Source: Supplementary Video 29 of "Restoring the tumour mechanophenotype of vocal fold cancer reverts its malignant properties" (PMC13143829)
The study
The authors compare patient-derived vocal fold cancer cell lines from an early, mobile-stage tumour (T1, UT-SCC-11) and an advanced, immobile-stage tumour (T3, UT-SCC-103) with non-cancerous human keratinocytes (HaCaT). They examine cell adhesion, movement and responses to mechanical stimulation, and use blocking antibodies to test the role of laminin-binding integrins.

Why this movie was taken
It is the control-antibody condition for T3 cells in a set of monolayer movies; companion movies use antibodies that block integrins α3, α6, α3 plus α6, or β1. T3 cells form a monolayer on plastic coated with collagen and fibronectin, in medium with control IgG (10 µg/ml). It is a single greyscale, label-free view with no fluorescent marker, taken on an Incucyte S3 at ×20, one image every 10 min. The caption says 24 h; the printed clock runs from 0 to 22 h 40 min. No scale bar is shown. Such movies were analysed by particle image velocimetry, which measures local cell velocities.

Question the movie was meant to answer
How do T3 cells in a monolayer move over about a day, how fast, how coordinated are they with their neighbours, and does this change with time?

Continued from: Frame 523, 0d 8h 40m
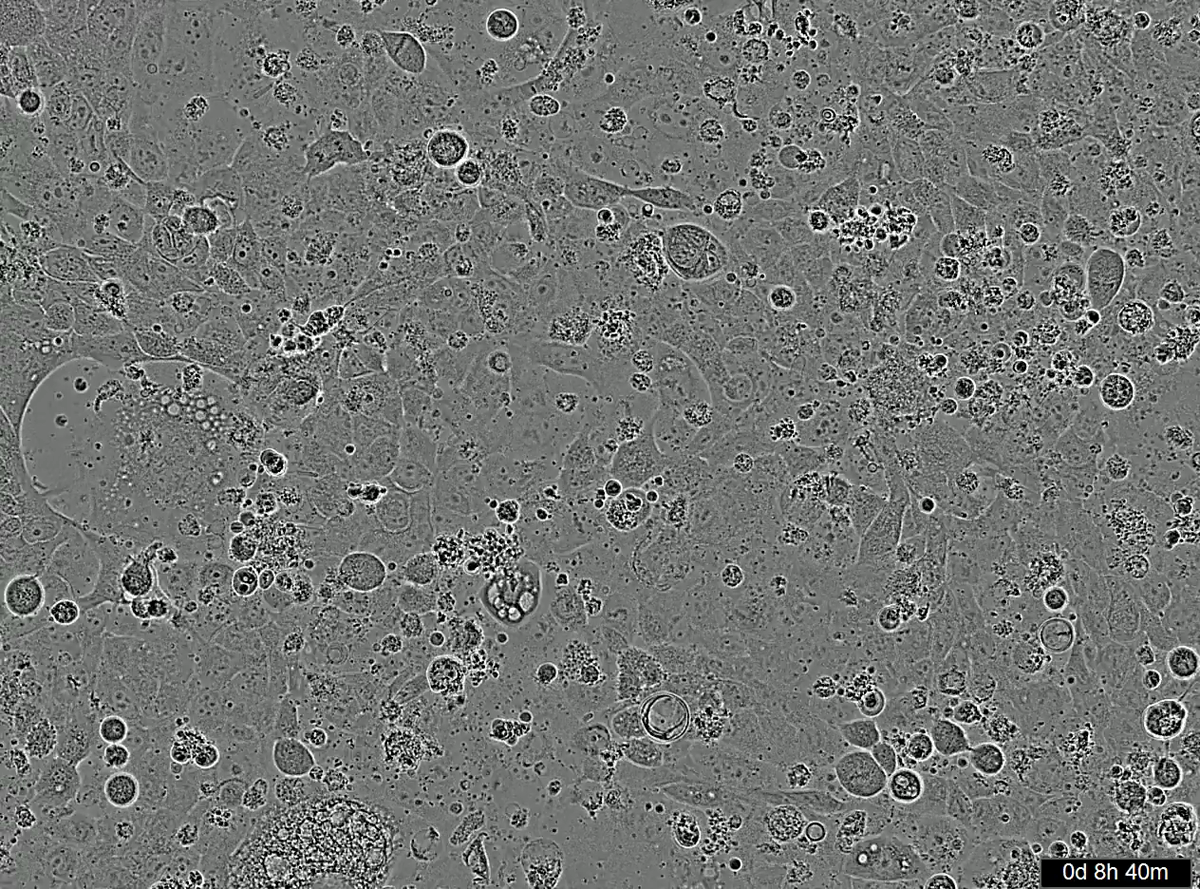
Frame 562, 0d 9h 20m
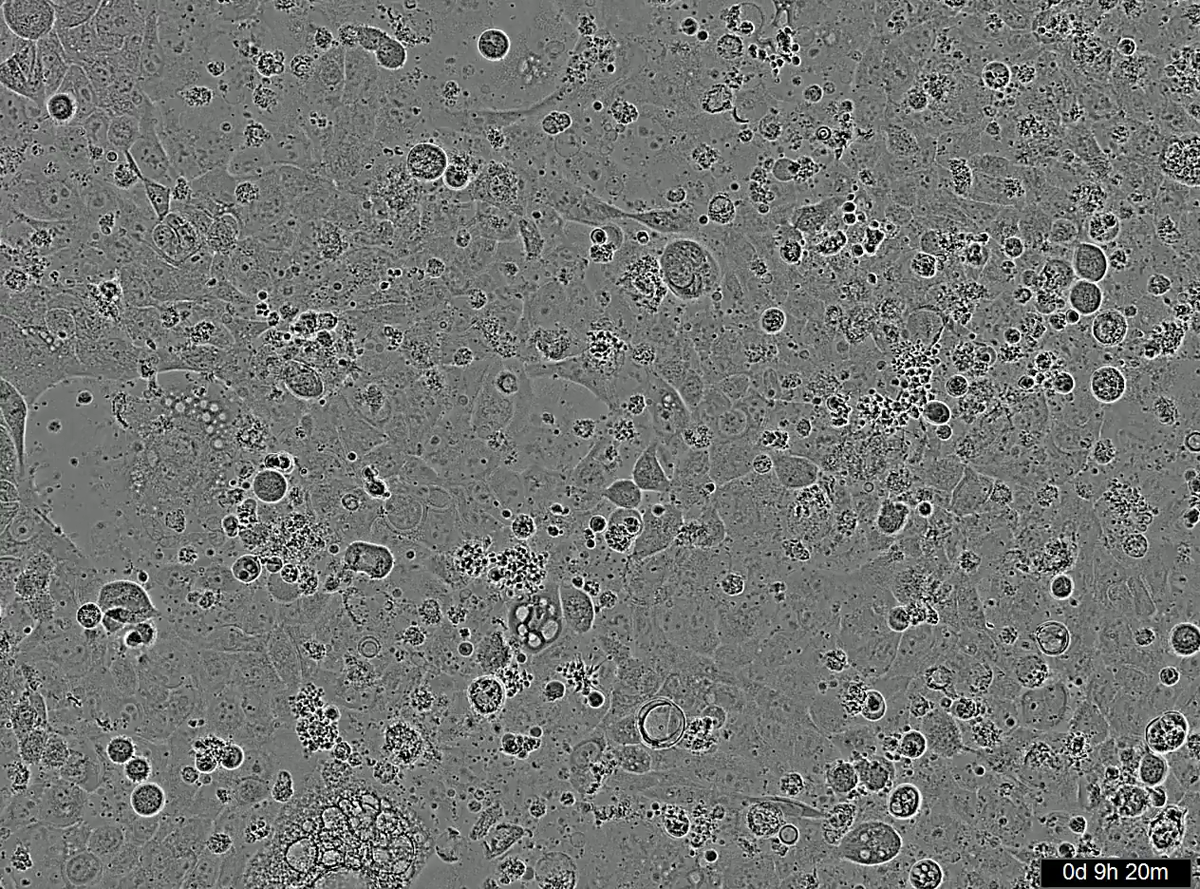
The same rounded state now leads two T3 cells in the lower left to opposite fates. One stays smooth until 9h10, then elongates into a waisted barrel by 9h20, as expected when a spindle lengthens and an actomyosin ring begins to close. The other breaks into a granular mass between 8h40 and 8h50, probably by apoptosis, so rounding alone predicts neither outcome. On the right, a spread oval cell becomes two similar spheres by 9h00, best explained by cytokinesis, and these have not flattened. Beside the flat vacuolated giant, another cell releases and becomes a smooth sphere by 9h00.

Collective drift has changed direction: the vesicular giant and nearby sphere chain now move right by over half a compact-cell width, reversing their earlier shift, while a sphere pair near the top moves left. This suggests locally shared but poorly persistent motion, probably because tension between patches keeps rebalancing. The vesicular giant's compartments also coarsen, possibly through vacuole fusion in a failing cell, and may alter velocity maps without migration.

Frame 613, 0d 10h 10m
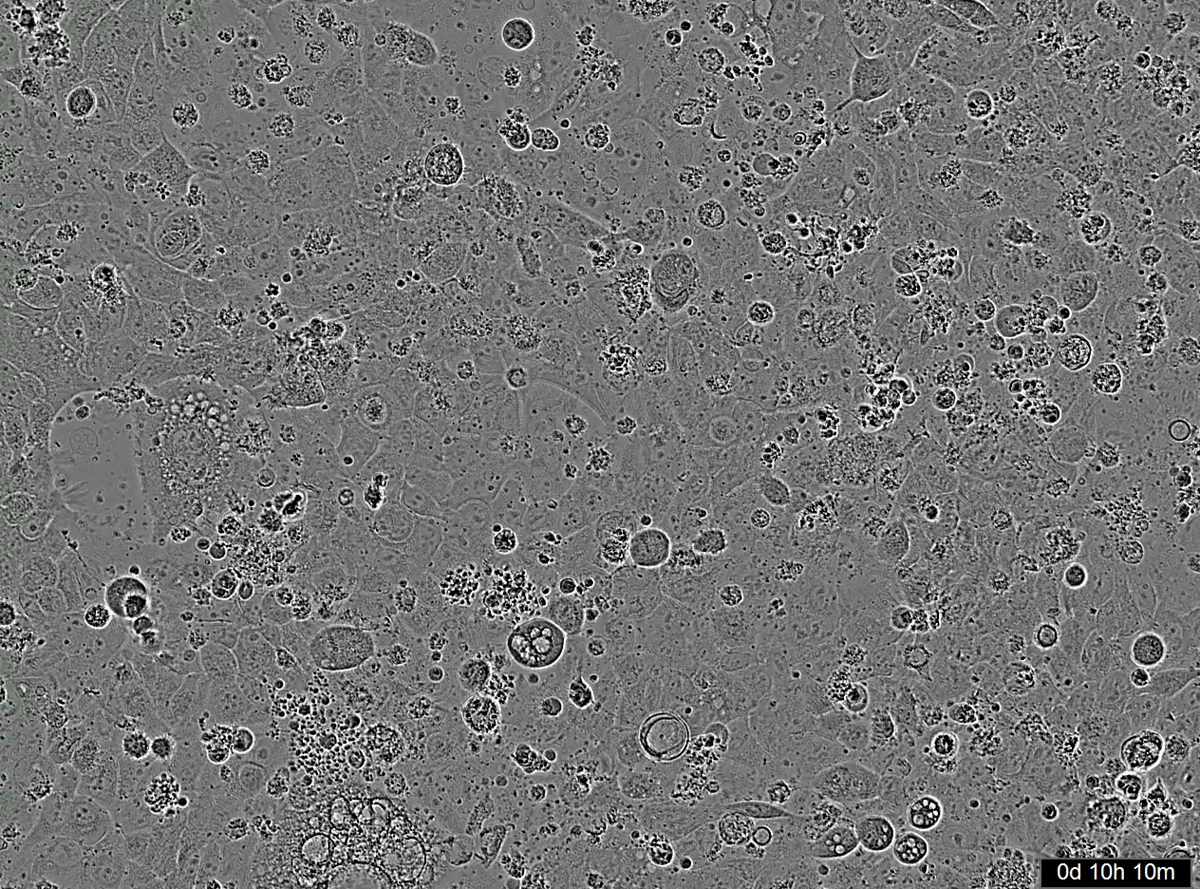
The T3 sheet keeps exchanging cells between spread and rounded states, while its two sides drift toward each other. The waisted barrel at lower left completes cytokinesis by 9h30, and its daughters largely flatten by 10h00, confirming the earlier reading and showing adhesions can rebuild within about half an hour. A vacuole-bearing oval cell at lower right also becomes two bodies by 9h40, so vacuoles need not mean a failing cell. The smooth sphere at lower left instead becomes a ragged heap by 9h50, probably by apoptosis.

Other cells are releasing. Just below the new daughters, a flat cell condenses into a granular barrel, while the vacuolated broad cell turns from a tethered teardrop into a smooth sphere by 10h10, probably as cortical tension outcompetes its adhesions.

Left-hand cells continue rightward as several far-right cells move steadily left, each by roughly half a compact-cell width or more. Opposing directions argue against stage drift and suggest regional, slow flows, although the far-right markers are mostly rounded cells that may be passengers.

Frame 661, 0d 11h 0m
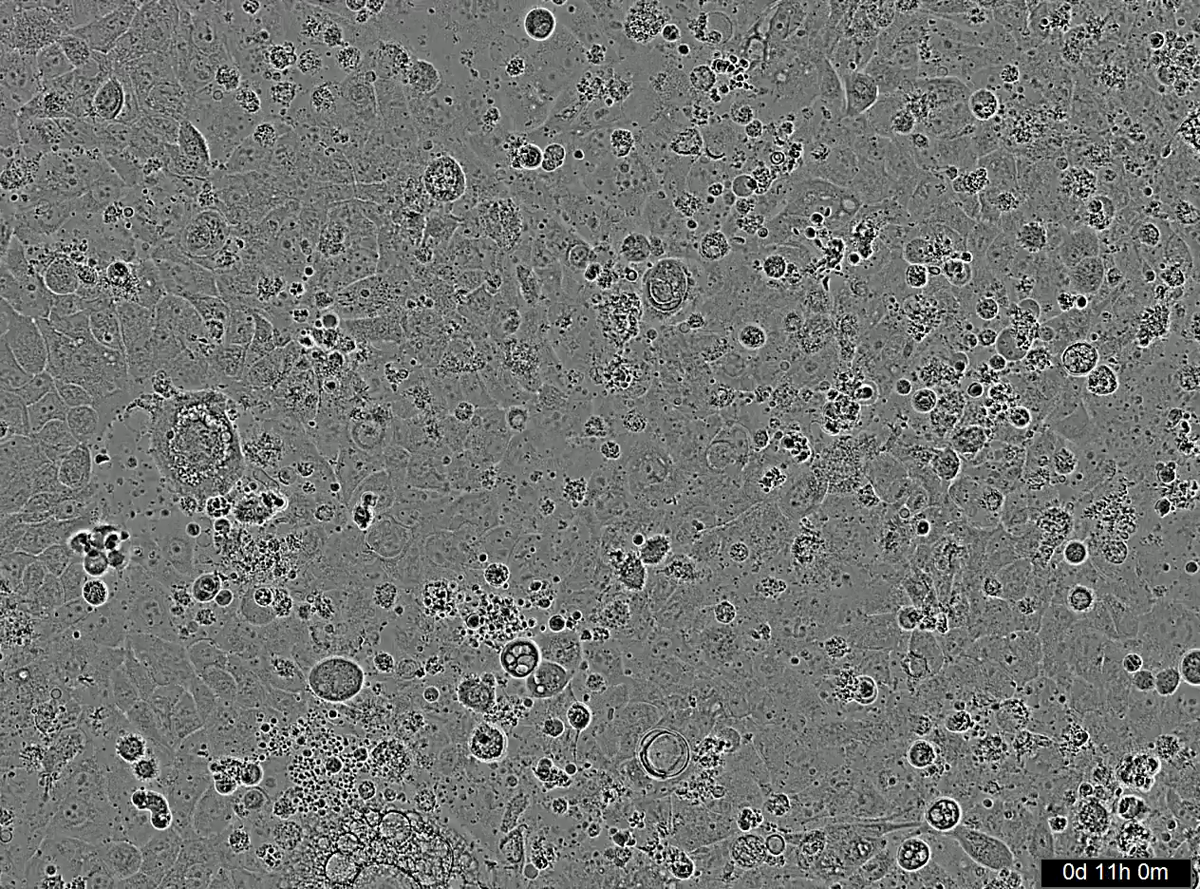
The T3 sheet is still turning over cells, and the vacuolated giant at the left is now losing its spread area. Its thin skirt draws in until a dense, sharp rim surrounds the granular centre by 11h00, probably as cortical tension beats its adhesions. Compact cells across the adjacent clear gap advance by roughly a cell width, perhaps crawling into free space.

The vacuolated sphere in the lower middle elongates at 10h40 and is two bodies by 10h50, one keeping most of the vacuoles. That fits cytokinesis with unequal inheritance and supports reading its rounding as mitotic. The large inclusion-bearing sphere below the giant instead breaks into dense lobes by 10h50, probably dying.

In the upper left, a sphere and a polygonal neighbour drift rightward together by most of a cell width, so that flow persists. A rounded cell at lower right now moves right, however, so the earlier leftward drift there was not sustained, or this loose cell is an exception.

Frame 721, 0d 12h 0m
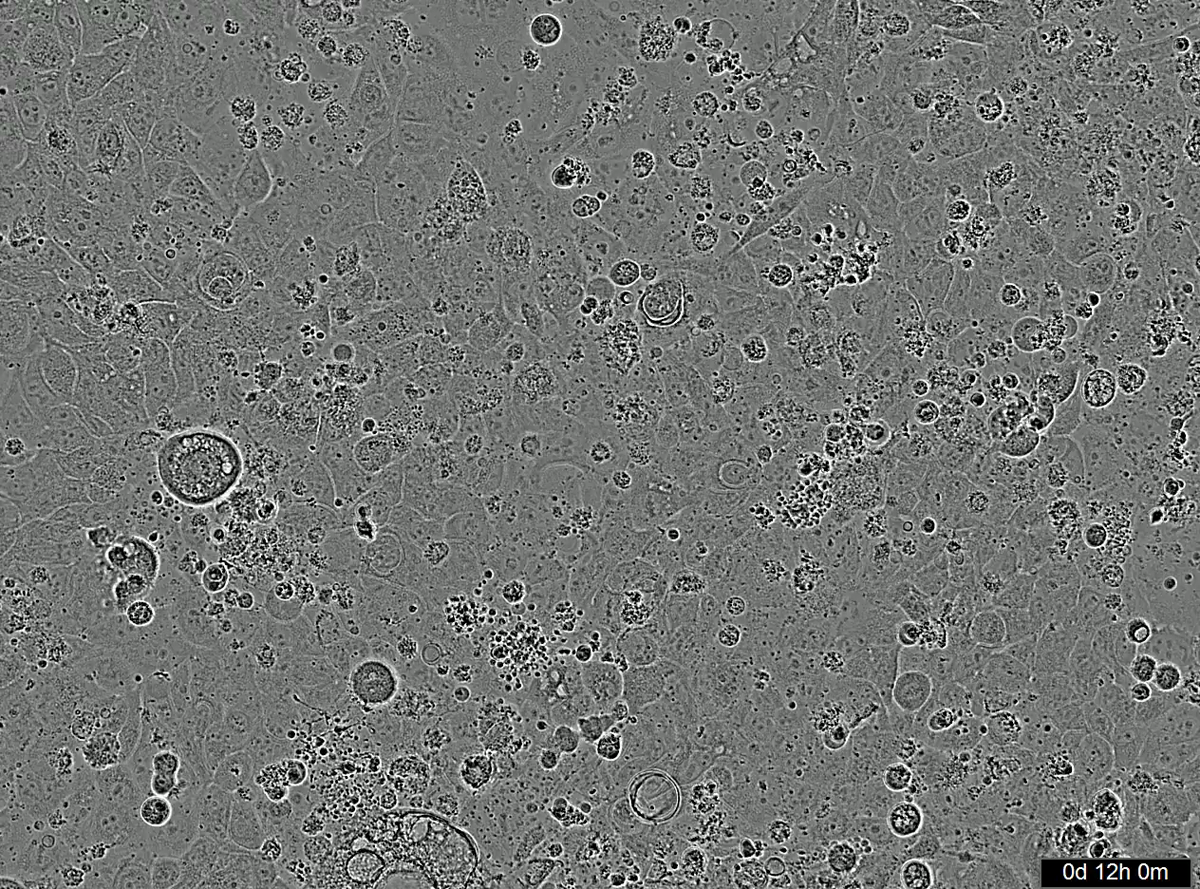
Rounding now extends to the largest T3 cells. The flat vacuolated giant finishes releasing: its remaining skirt draws in by 11h20–11h30, and it is a smooth, thick-rimmed sphere by 11h50, probably because cortical actomyosin outcompetes its last adhesions. Its intact outline leaves mitosis, detachment and early death all open. The vesicular giant at the lower edge also gains a sharp, curved border, suggesting that tension is rising there.

Other cells regrip. The vacuole-rich daughter in the lower middle stays round until 11h30, then largely flattens by 12h00, which supports the earlier reading of cytokinesis and shows that its vacuoles do not prevent respreading. Beside the rounded giant, the sphere cluster becomes part of a larger vacuolated body, perhaps through engulfment or a cell rounding beneath it.

Motion has become far more coordinated: about three quarters of the sheet now drifts toward the lower edge, slightly rightward, and the upper-left flow has turned downward with it. Typical shifts are near half a compact-cell width in the hour, largest on the left and in the lower middle and small at the far right. That gradient fits a broad collective flow, although a slow stage offset could add a shared part.

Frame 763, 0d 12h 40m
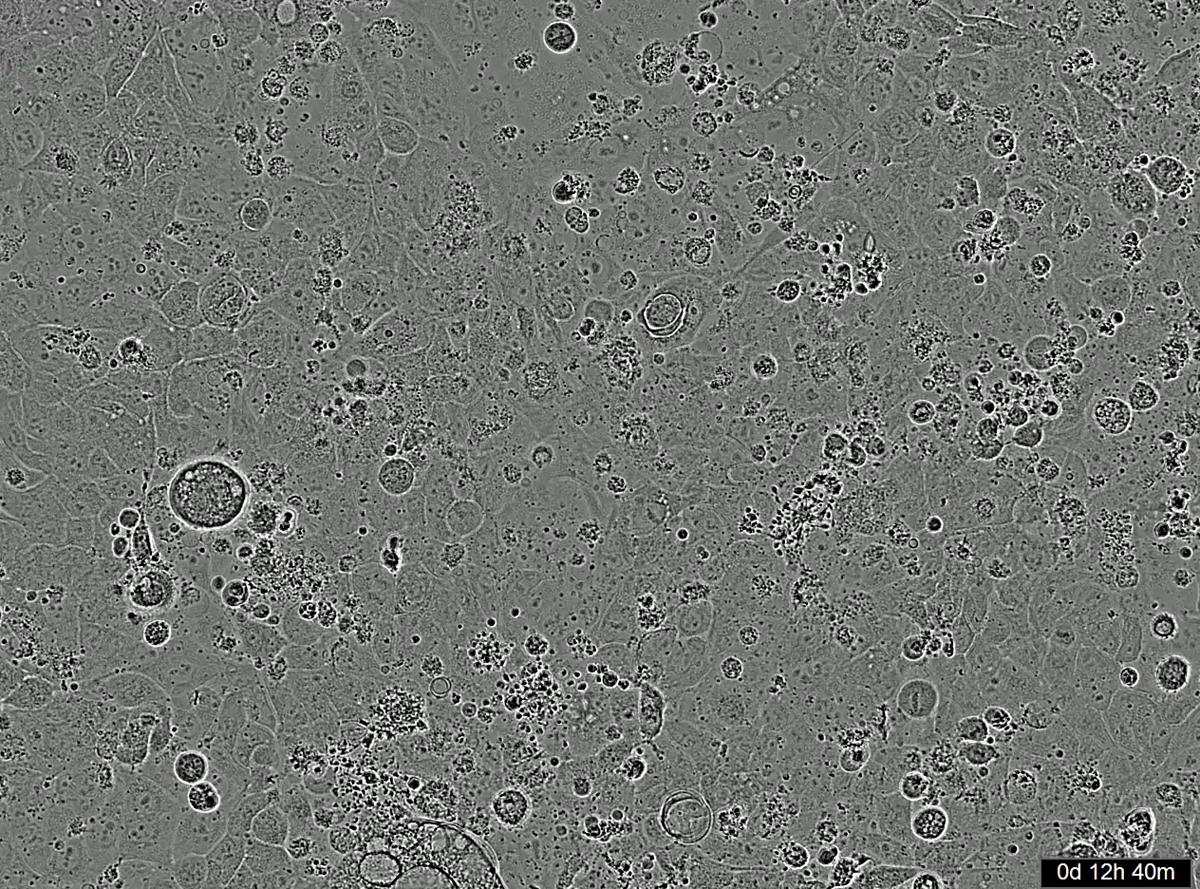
Death and mitotic-type rounding are both still turning over the T3 sheet. The smooth sphere in the lower left breaks into lobes by 12h10 and is a ragged heap by 12h40, so its condensation at about 10h10 led to death, most likely apoptosis. Two other cells round but stay intact: a stalked, teardrop cell in the upper left becomes a sphere by 12h10, and a flat oval cell to the right of the rounded giant gains a sharp circular outline, so either could still divide, die or regrip.

The giant remains one smooth sphere, still undecided. The vacuolated body below it shrinks to a compact granular cell with a trailing strand, while small spheres reappear separately beside it. That weakens the engulfment idea and favours contraction or break-up of a failing cell.

Markers on both sides now shift toward the lower edge and slightly right. A stage offset may contribute, but displacements range from little to over half a compact-cell width, and the giant moves gradually, so regional flow probably remains.

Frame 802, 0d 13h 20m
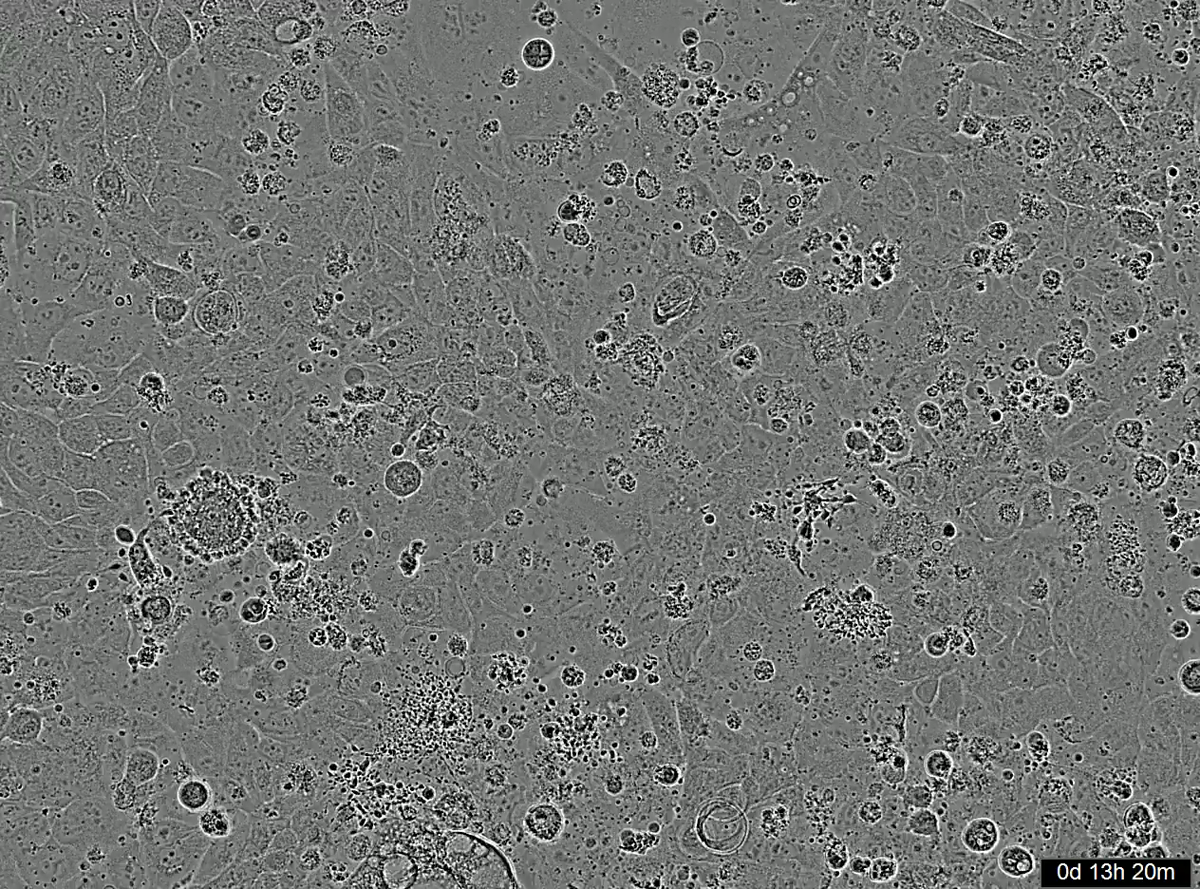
The largest T3 cell ends its smooth rounded phase in a burst of blebs. The vacuolated giant stays a thick-rimmed sphere until 13h10, then by 13h20 is a granular body ringed by blebs. Cortical actomyosin probably drives this sudden blebbing after nearly 90 rounded minutes, either in apoptosis or in a mitotic cell trying to exit or cleave, since presumed daughter cells in this sheet also turn rough-surfaced for a time. No clean furrow is visible, so its fate stays open. Compact neighbours show no immediate rush toward it.

Division continues. A rounded cell at lower right, with a faint midline bar at 12h40 that may be aligned chromosomes, is two adjacent, flatter bodies by 13h00. Below the giant, a flat cell draws in to a dense polygon by 13h00, is a rough-surfaced pair at 13h10, and has flattened back by 13h20. That is best explained by a rapid division without full detachment. The ring-like vacuole above mid-field crumples, probably losing its contents.

Cells near the top edge slightly left while lower-field cells move right, and most also shift downward. The downward part is widely shared, but the opposing sideways parts show that regional flow continues on top of it.

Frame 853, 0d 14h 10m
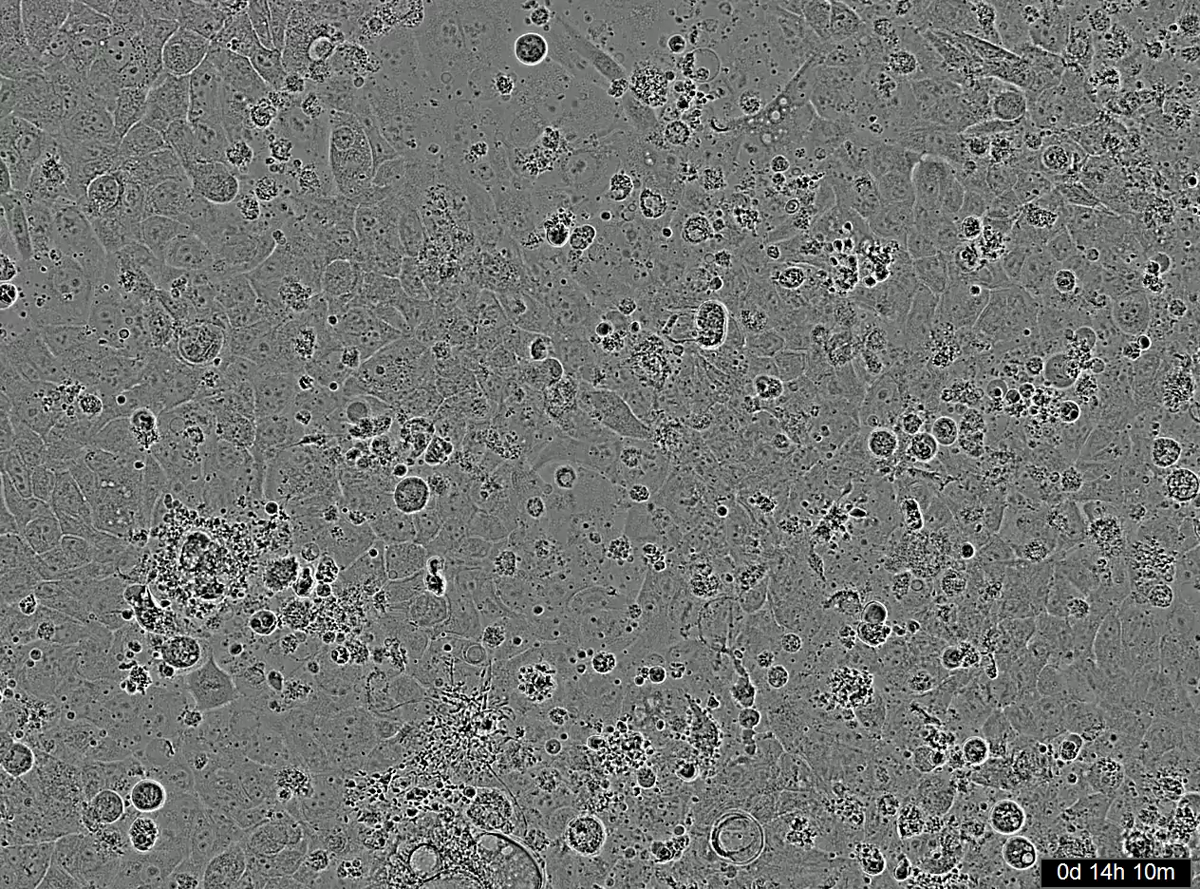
The T3 sheet is losing more cells, while its lower regions pull apart. The giant's bleb ring spreads into a wide granular halo around a lobed core, as expected if fragments loosen after death, though a living cell flattening beneath its own blebs would look alike. No neighbour has clearly filled its place. In the lower middle, two flat cells narrow to spindles by 13h40 and hold that shape until about 14h00. By 14h10 one is granular debris, so here release probably led to death, while the other is pinched into a chain of beads and could still be dividing, retracting or dying.

Other cells contract without a clear fate. Below the giant, a barely visible cell becomes a concave, cornered polygon by 14h10, suggesting actomyosin pulling between remaining adhesions. Debris near the vesicular giant becomes star-shaped, perhaps strung along retraction fibres of a cell shrinking beneath it. Where the vacuole crumpled, a sharp-edged rounded body appears by 13h50, possibly its former host.

Lower-left spheres drift left by nearly a compact-cell width while lower-middle cells move right. This divergence rules out stage drift alone and may stretch the sheet between them.

